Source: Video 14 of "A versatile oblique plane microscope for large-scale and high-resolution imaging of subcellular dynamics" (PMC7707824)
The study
The authors build a light-sheet microscope that lights the sample with a tilted sheet and collects the fluorescence through the same objective, and test it on many samples, from single cells to embryos and tissue slices.

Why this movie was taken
It is the developing-embryo test, needing a large field and fast volumes. A living Drosophila embryo, stage 6 at the start (gastrulation), carries gap43-mCherry, a membrane-targeted red fluorescent protein that outlines cells, shown in grey. The embryo was dechorionated and lay in a drop of water on a glass-bottom dish; no treatment. One volume about every 23 s; the printed clock runs from 00:00 to 68:28, read as min:s. The matching figure is a deconvolved maximum intensity projection. The narrow strips at the right and bottom are unlabelled, probably side views of the same volume. The embryo's axes are not marked. The scale bar has no printed value; it is probably 20 µm, as in the matching figure.

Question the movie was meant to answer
How do the cells and the tissue of the embryo change in shape and position during this period of gastrulation?

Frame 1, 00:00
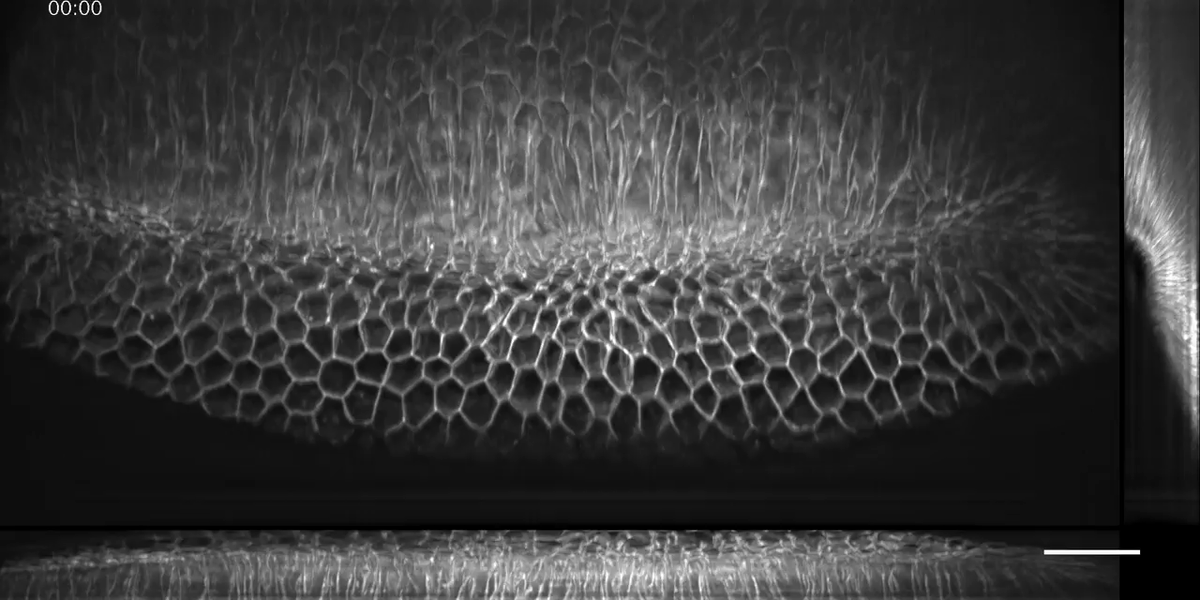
This Drosophila embryo has just turned from a syncytium into a single-layered epithelium. In work on other embryos, about 6,000 columnar cells enclose the yolk at this stage, held together by apical adherens junctions. Gastrulation then reshapes the sheet without needing growth. Apical myosin constricts ventral cells, which fold inward as mesoderm; a cephalic furrow forms across the head–trunk boundary; the posterior midgut invaginates; and the germ band lengthens as cells exchange neighbours. Gap43-mCherry marks every plasma membrane, so the movie can follow cell outlines and tissue position but not myosin or cell fate.

The epithelium is already folding. Cells near the embryo's edge form a close-packed mosaic of mostly five- and six-sided outlines, as expected of a sheet not yet strongly deformed. Farther in, the outlines become small, crowded and skewed along a band parallel to the embryo's length, and at that level the cross-section strip shows an open, concave groove with cell walls fanning inward from it. The band is therefore a fold, and its length and its small apices make it most likely the ventral furrow. Beyond it run long, parallel membranes, probably the lateral walls of tall columnar cells leaning into the groove. Near mid-length, some cells are drawn out and slanted, hinting that the furrow already pulls on its neighbours.

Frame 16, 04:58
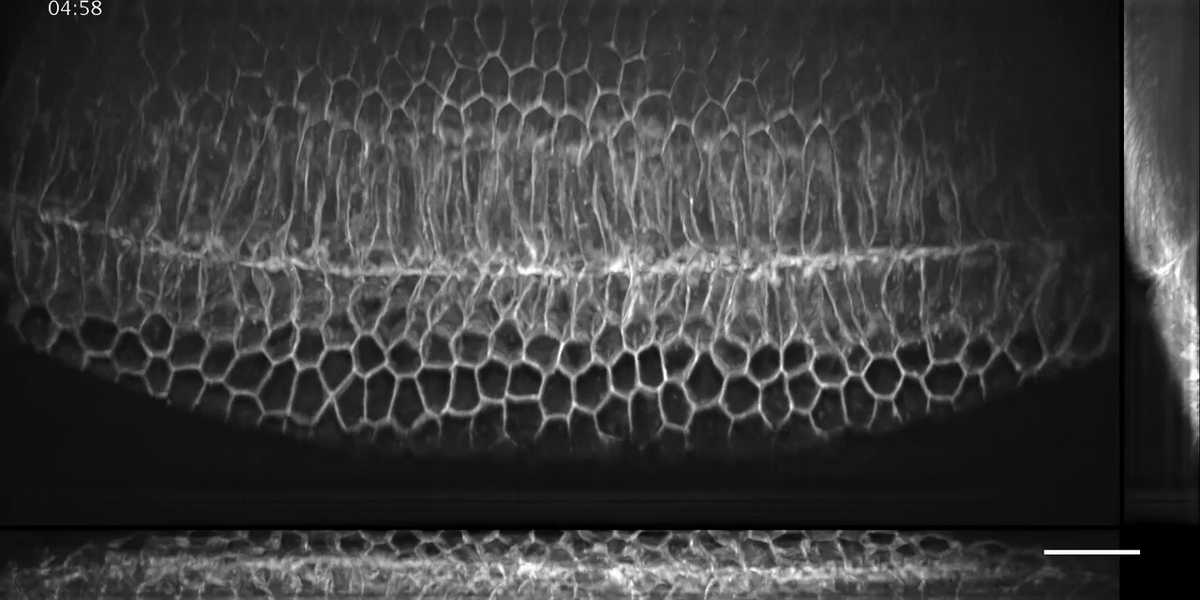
The embryo is closing its ventral furrow. In cross-section the open groove narrows, then seals into a thin line of apposed membranes running inward by about 02:40. Over the same interval the small, crowded cells of the band disappear from the surface and a sharp seam replaces them along most of the visible length. Most of this happens in the first three minutes; afterward the seam stays put and changes little.

These small cells are probably apically constricted mesoderm, drawn inside as actomyosin pulls on shared junctions and, as work in other embryos suggests, as they shorten from apex to base. Flanking cells are pulled toward the seam from both sides, the near flank at up to about 5 µm/min (if the scale bar is 20 µm), and long membranes now converge on it. Those are either leaning lateral walls or stretched apices; the projection cannot separate them. In other embryos the invaginating mesoderm does stretch the ectoderm toward the midline [PMC11081494].

From about 03:00 the tissue also begins to lengthen. Near-flank cells at one end of the field drift about 3 µm/min along the embryo while those at the other end drift about 2 µm/min the opposite way. In other embryos germ-band extension starts together with mesoderm and endoderm invagination [PMC4636290], which would fit.

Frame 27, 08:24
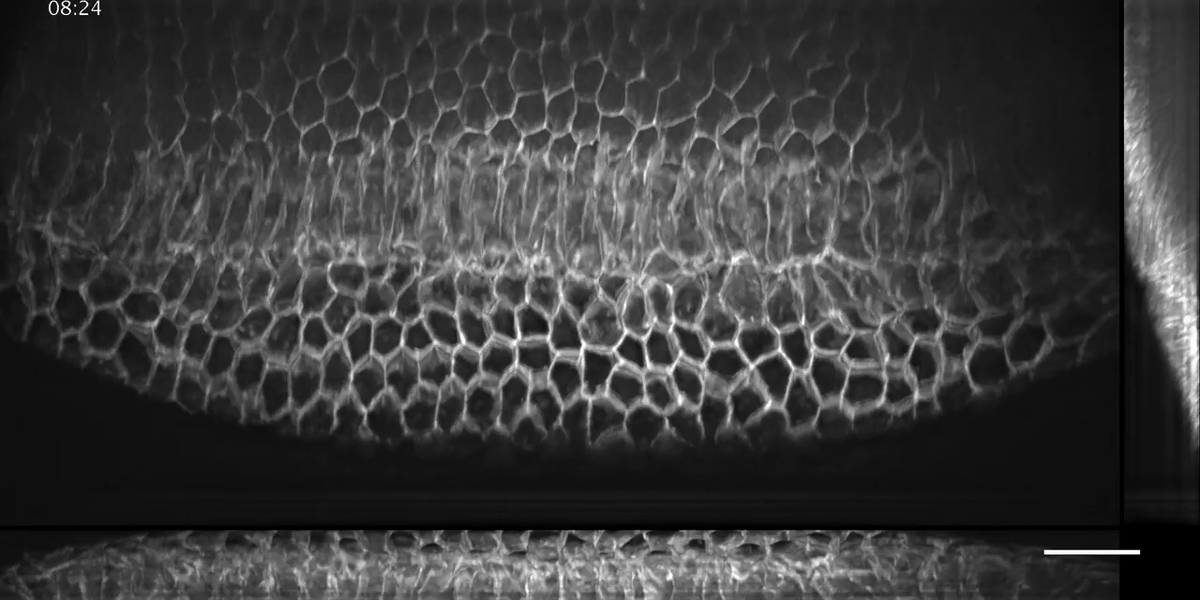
With the mesoderm now inside, the embryo is smoothing its ventral surface, and the ectoderm drawn toward the midline is settling back into an ordinary epithelium. On the near flank, by the embryo's edge, the long converging membranes give way to compact polygons, first beside the existing mosaic and then up to the seam, adding about two rows. This starts slowly and is clearest after about 06:30. The seam holds its position but loses its sharp, continuous line, and in cross-section its surface notch is nearly gone by 08:24.

Convergence has not stopped: cells on both flanks still travel roughly 12 µm toward the seam (20 µm bar), slowing from about 4 to 3 µm/min. Probably the inward pull is easing, letting leaning or stretched cells stand upright and regain compact apices as they arrive. The opposite flank moves as far but keeps its long membranes, that band narrowing by only a few micrometres; the oblique view may exaggerate this difference.

The sheet keeps lengthening slowly, by about 1.5–2% per minute: cells at one end slide along the embryo at nearly 4 µm/min while those at the other end barely move. New rows alone do not demonstrate neighbour exchange, since most occupy ground where long cells already lay.

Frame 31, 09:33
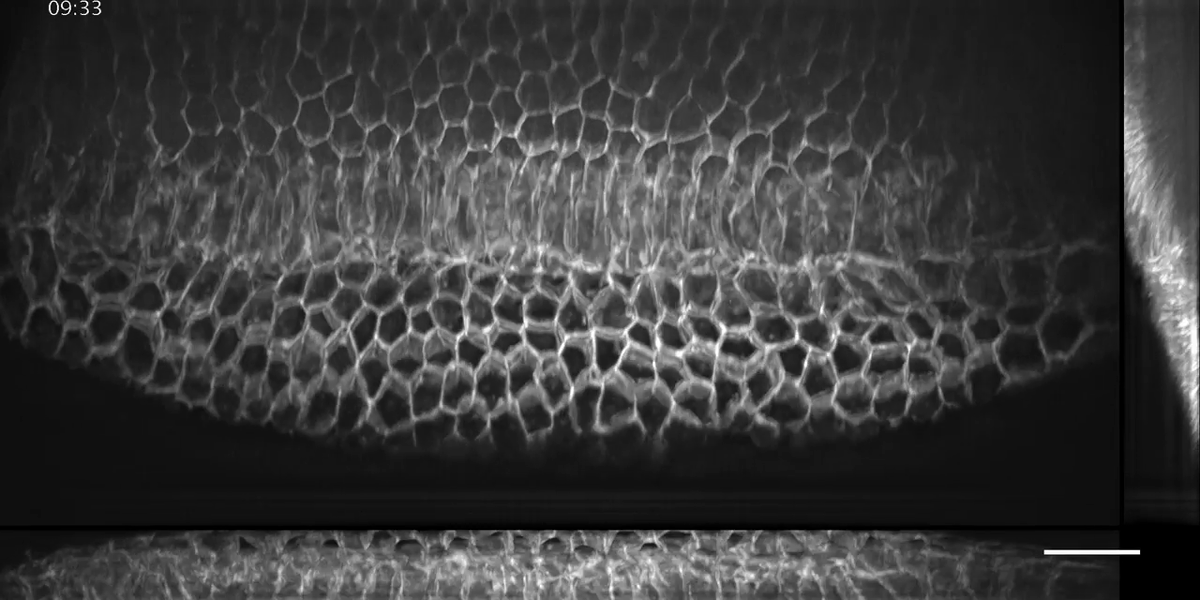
The ectoderm is moving toward the closed ventral seam from both sides while the near flank finishes regaining compact apices. The seam barely moves, yet tissue on each flank comes about 3 µm closer (if the scale bar is 20 µm). Opposite motions toward a stationary seam argue against rolling of the whole embryo. More lateral cells come into fuller view behind.

Beside the seam, pale, rounded outlines become clearer polygons, so the recovery described earlier now reaches the midline. Their pale interiors were probably apical or sloping membrane seen face-on. Double contours farther out likewise suggest tilted lateral walls.

The tissue is also stretching along the embryo. Cells at the leading end travel about 5 µm/min, those at the other end less than 1 µm/min, so the field lengthens by roughly 2–3% per minute. Some cells look slightly flatter across the midline axis. Together these fit early convergence and extension of the germ band, with the leading end probably posterior, though no neighbour exchange is visible in so short a time. The opposite flank still shows a broad band of long membranes, so it lags in cell shape but not in movement.

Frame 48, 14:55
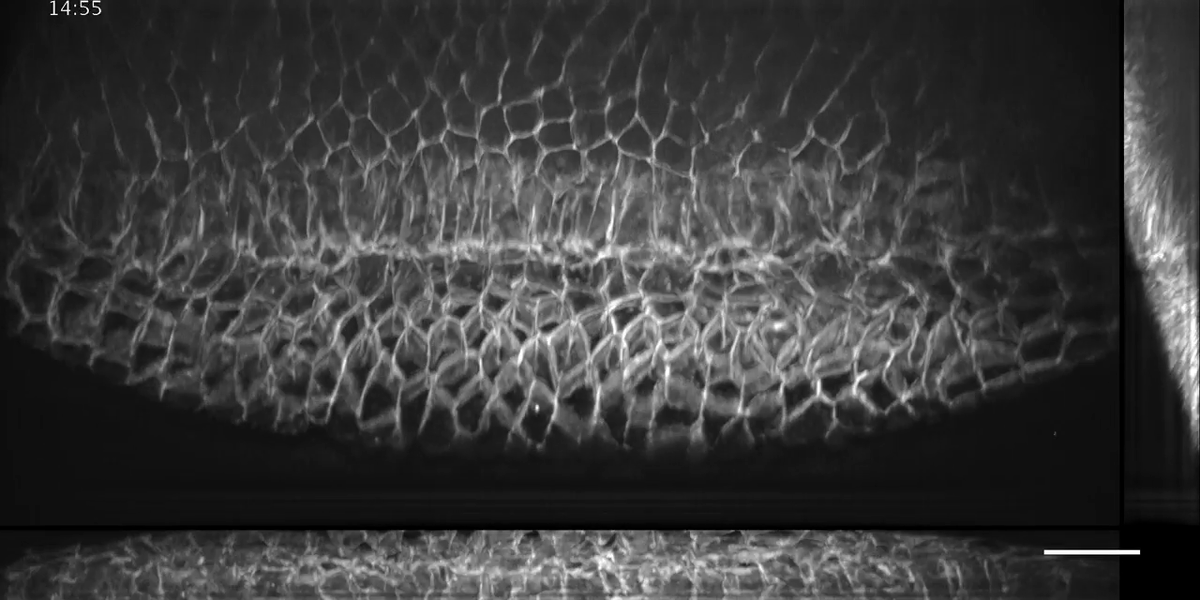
The germ band is now clearly lengthening as it narrows. Cells at the leading end speed up to about 6–7 µm/min, while by about 13:00 those at the opposite end move backward at about 2 µm/min (20 µm bar), so the field between them stretches faster and faster, from about 3% to 4.5% per minute. Rigid sliding cannot make the two ends separate. Cells on the near flank meanwhile come about 9 µm closer to the midline and those on the opposite flank about 7 µm, and the opposite flank's long-membrane band narrows gradually from roughly 20 to 15 µm.

On the near flank cells also lean and shear rather than simply stand upright. From about 10:42 lateral cells gain pale sloping faces and doubled outlines; by about 13:00 rows nearer the seam have flattened into narrow shapes along it, and the clean mosaic becomes a lattice of crossing membranes. In the lengthwise section, the row of open cell profiles just under the surface gives way to oblique membranes. The compact apices of the earlier notes were therefore transient. The seam becomes brighter and more continuous, probably from packed membranes.

Posterior endoderm invagination, which pulls on the germ band in other embryos [PMC4636290], could drive part of this stretch, as could cell intercalation. On the opposite flank, two cells that had met only at a corner share a contact about 2 µm long, running lengthwise, by 14:32. That could be an intercalation resolving, but one short contact is weak evidence.

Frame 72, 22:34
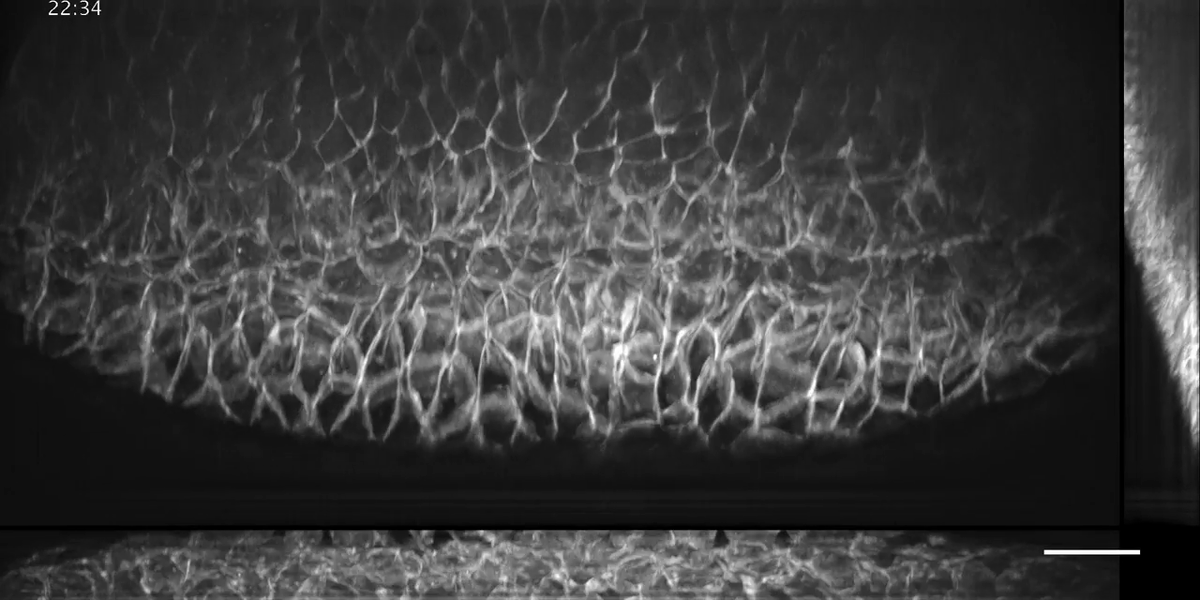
The ectoderm reaches its fastest extension here, and its closed midline loosens. Up to about 19:00 the field lengthens by about 5% per minute: tissue at the leading end flows at 6–7 µm/min (20 µm bar), mid-length tissue at 1–4 µm/min, and the trailing end drifts slowly the opposite way. By the end of the interval, stretches of tissue in the middle of the field are nearly twice as long as at about 07:00. Work elsewhere finds posterior endoderm pulling and cell intercalation acting together at this stage [PMC11081494], so the leading end is probably posterior.

Intercalation is visible among the opposite-flank polygons. A junction about 5–6 µm long, running across the embryo's axis, brightens and shrinks until its two ends meet by 19:53, bringing four cells to one corner. In other embryos myosin is enriched on such junctions and shortens them; this marker cannot show that.

From about 17:35 the bright seam breaks into zigzag junctions around broader, rounder profiles, probably midline cells regaining apical area. Mitotic rounding is possible, but no division is visible. Near-flank outlines steadily become long membranes running toward the midline, with broad pale faces between them, so these cells are either stretching or leaning further. By about 20:16 dark notches open between surface cells in the lengthwise section, so apices are probably bulging rather than lying flat.

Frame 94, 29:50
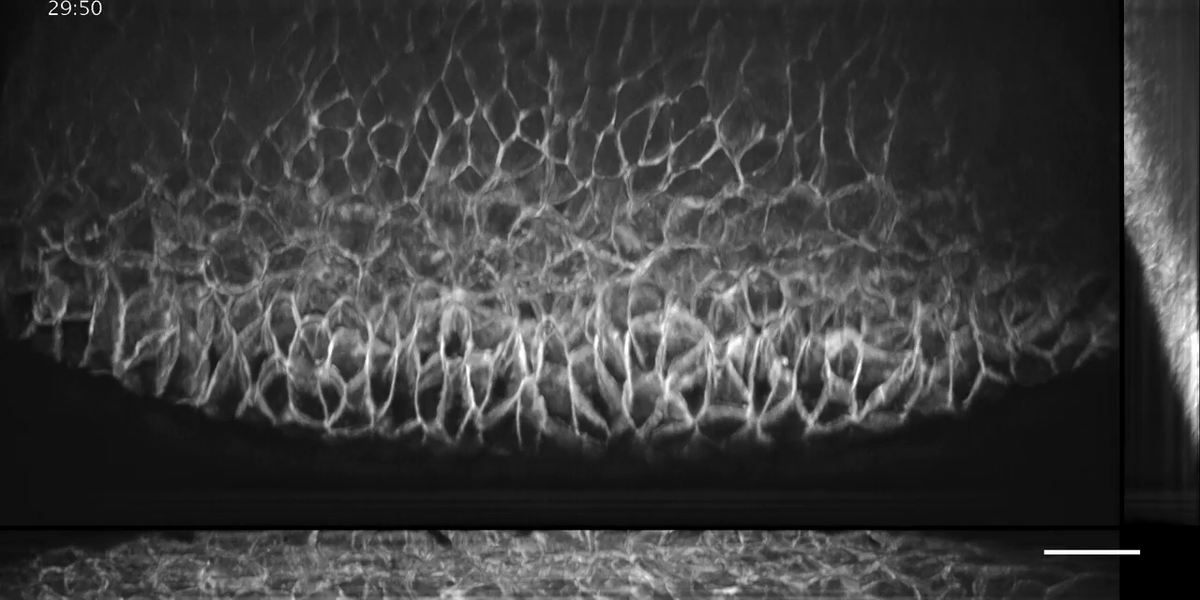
The ectoderm's extension slows sharply while an intercalation completes and midline cells swell into broad, rounded profiles. Within about two minutes of 23:00, flow at the leading end drops from about 6 to 3 µm/min (20 µm bar) and stretching from about 4% to 2% per minute, then to little more than 1%. The trailing end stops moving backward and joins the common drift. In other embryos, cell elongation along the axis ceases abruptly about 15 minutes into extension, when the posterior midgut drops inward [PMC4636290]; loss of that pull could explain this drop.

On the opposite flank, the four cells that had come to a single corner now separate along the embryo's length. By 23:43 the cell nearer the edge and the cell nearer the midline touch, and by 28:41 the two former neighbours stand about 5 µm apart. This neighbour exchange, ordered along the axis, is direct evidence for germ-band extension.

The seam's last straight stretch, near the leading end, fades after about 26:00, leaving curved outlines roughly 10–12 µm across. Relaxing apices could explain these, or mitotic rounding; no cleavage furrow is visible. Opposite-flank polygons advance roughly 5 µm toward the midline. Near-flank cells stay elongated but gain arched outlines, probably domed apices, while most notches shrink by 29:50, suggesting tighter packing at the surface.

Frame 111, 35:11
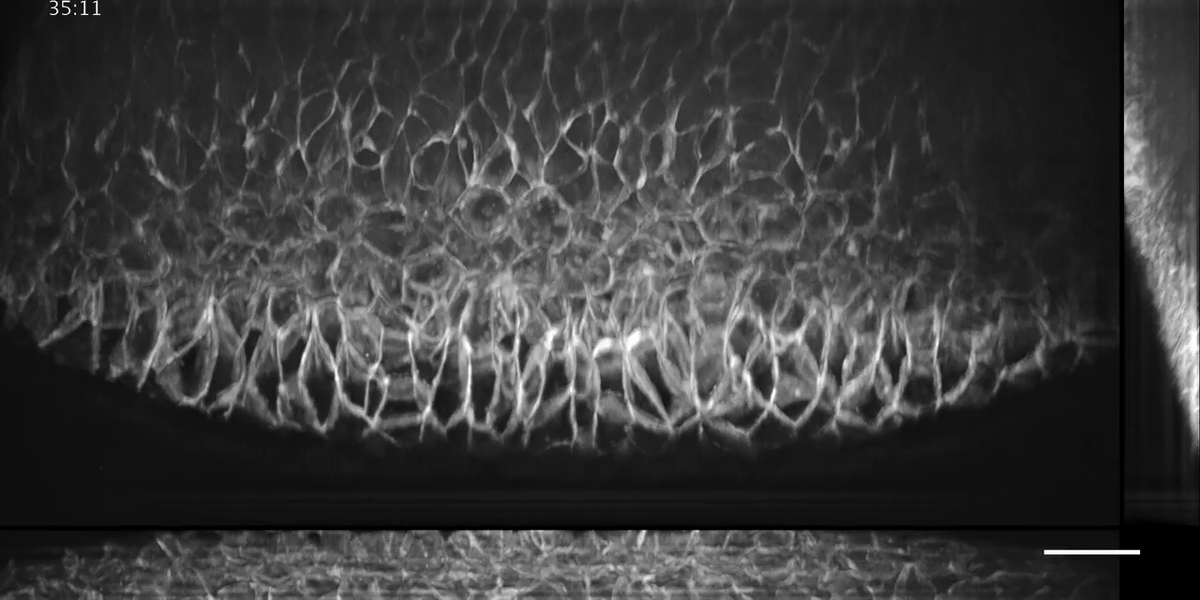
Some midline cells are now rounding up, which points to mitosis. At the border between the midline band and the opposite-flank polygons, a broad angular cell becomes nearly circular between about 32:30 and 34:02, and by 35:11 a second circle about 10 µm across (20 µm bar) lies beside it. Both were separate cells before rounding, so the pair is two neighbours rounding in turn rather than newly split daughters. Their place and broad apices suggest mesectoderm, the midline cells that in other embryos are among the first to divide, roughly 35 minutes after extension starts [PMC11165716]. Cells entering mitosis stiffen their cortex and loosen from their neighbours. Without a DNA marker or a visible furrow, division remains an inference here. Bright puncta inside these cells are probably internal membrane vesicles.

On the near flank, the arched outlines give way to longer, straighter membranes, so those cells remain stretched or leaning. The lengthwise flow continues steadily, from about 1 µm/min at the trailing end to about 3 µm/min at the leading end, and the field still lengthens by about 1% per minute. Extension therefore goes on in a slow phase, and the rounding cells do not visibly disturb it. Convergence is slower, with opposite-flank polygons advancing little toward the midline.

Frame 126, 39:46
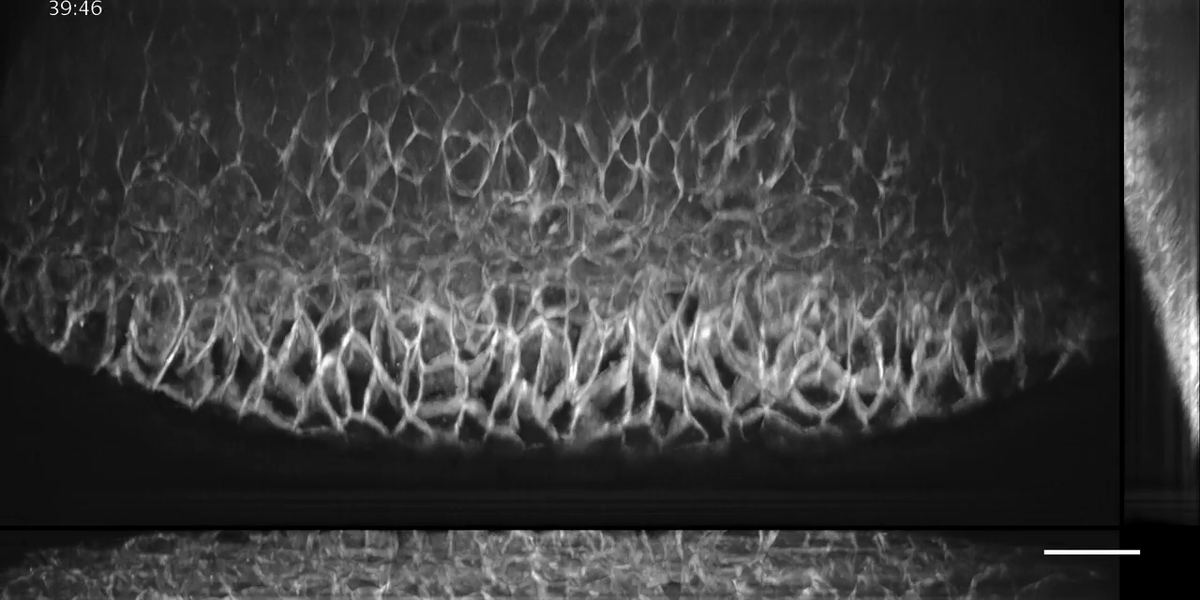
The ectoderm is still flowing and slowly stretching along the embryo. Junctions of the opposite-flank polygons and a fan of stretched near-flank membranes move together, from about 1 µm/min at the trailing end to nearly 4 µm/min at the leading end (20 µm bar). The field lengthens by 1–2% per minute, as expected of the slow phase of germ-band extension and not of whole-tissue sliding. I trace no new neighbour exchange in this interval.

The two rounded cells at the border of the midline band lose their smooth circles. They first broaden, then after about 37:29 become angular outlines crossed by membranes. Mitotic exit with cytokinesis would do this, but overlapping neighbours could also supply the partitions, and no furrow is clear. By 39:46 broad rounded profiles, roughly 14 µm across, sit farther along the same border toward both ends, so rounding is probably patchy and staggered.

Near-flank cells remain long or leaning. Where they meet the midline, a few compact, box-like profiles appear from about 37:29, perhaps cells rounding or recovering small apices. On the opposite flank, two apices close to the midline border begin to shrink, one of them from about 40 to 30 µm², so those cells may be constricting apically.

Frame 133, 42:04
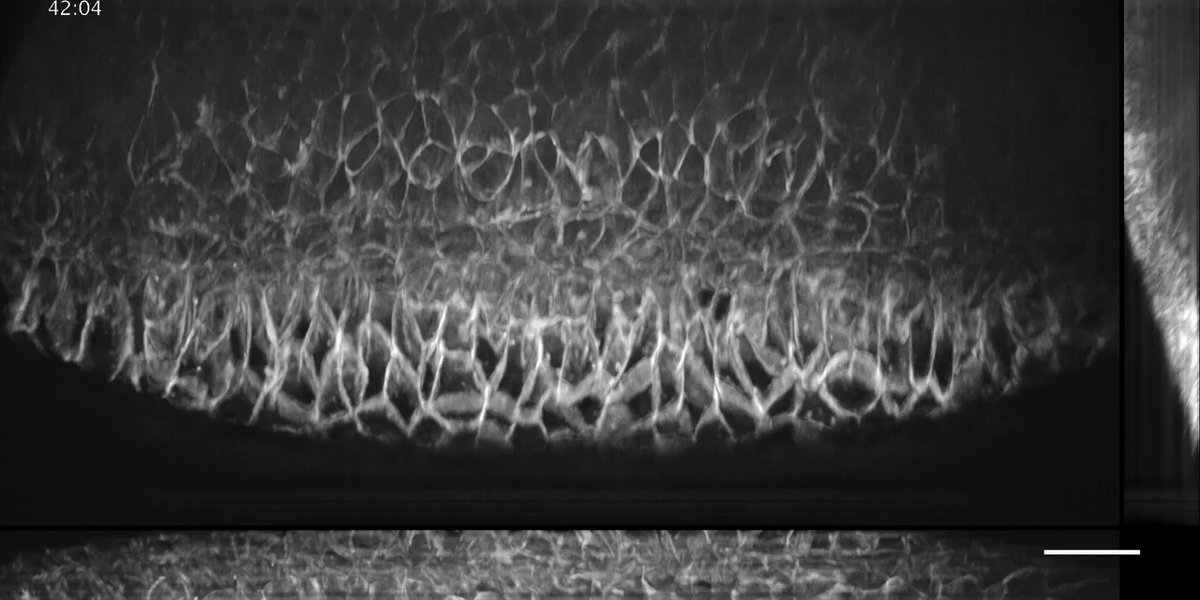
The ectoderm's rounding now appears on both flanks while the midline band reorganizes, which supports patchy, staggered mitosis. Near the embryo's edge, an arched cell closes into an almost circular outline about 12 µm across (20 µm bar), and a rounded cell among the opposite-flank polygons also becomes fuller. Both probably stiffen their cortex as they enter division, but no furrow is visible.

The broad rounded cells along the midline border persist until about 40:55, then lose their smooth outlines. By 41:41 finer, partly lengthwise membranes occupy that border. Mitotic exit and repacking could explain this, though deeper membranes or movement during scanning could contribute, since the lengthwise section also becomes streaked.

Rounded cells and a dark gap between near-flank cells drift the same way at roughly 2 µm/min, faster toward the leading end, so slow germ-band extension continues alongside these shape changes. Most near-flank cells remain stretched or leaning.

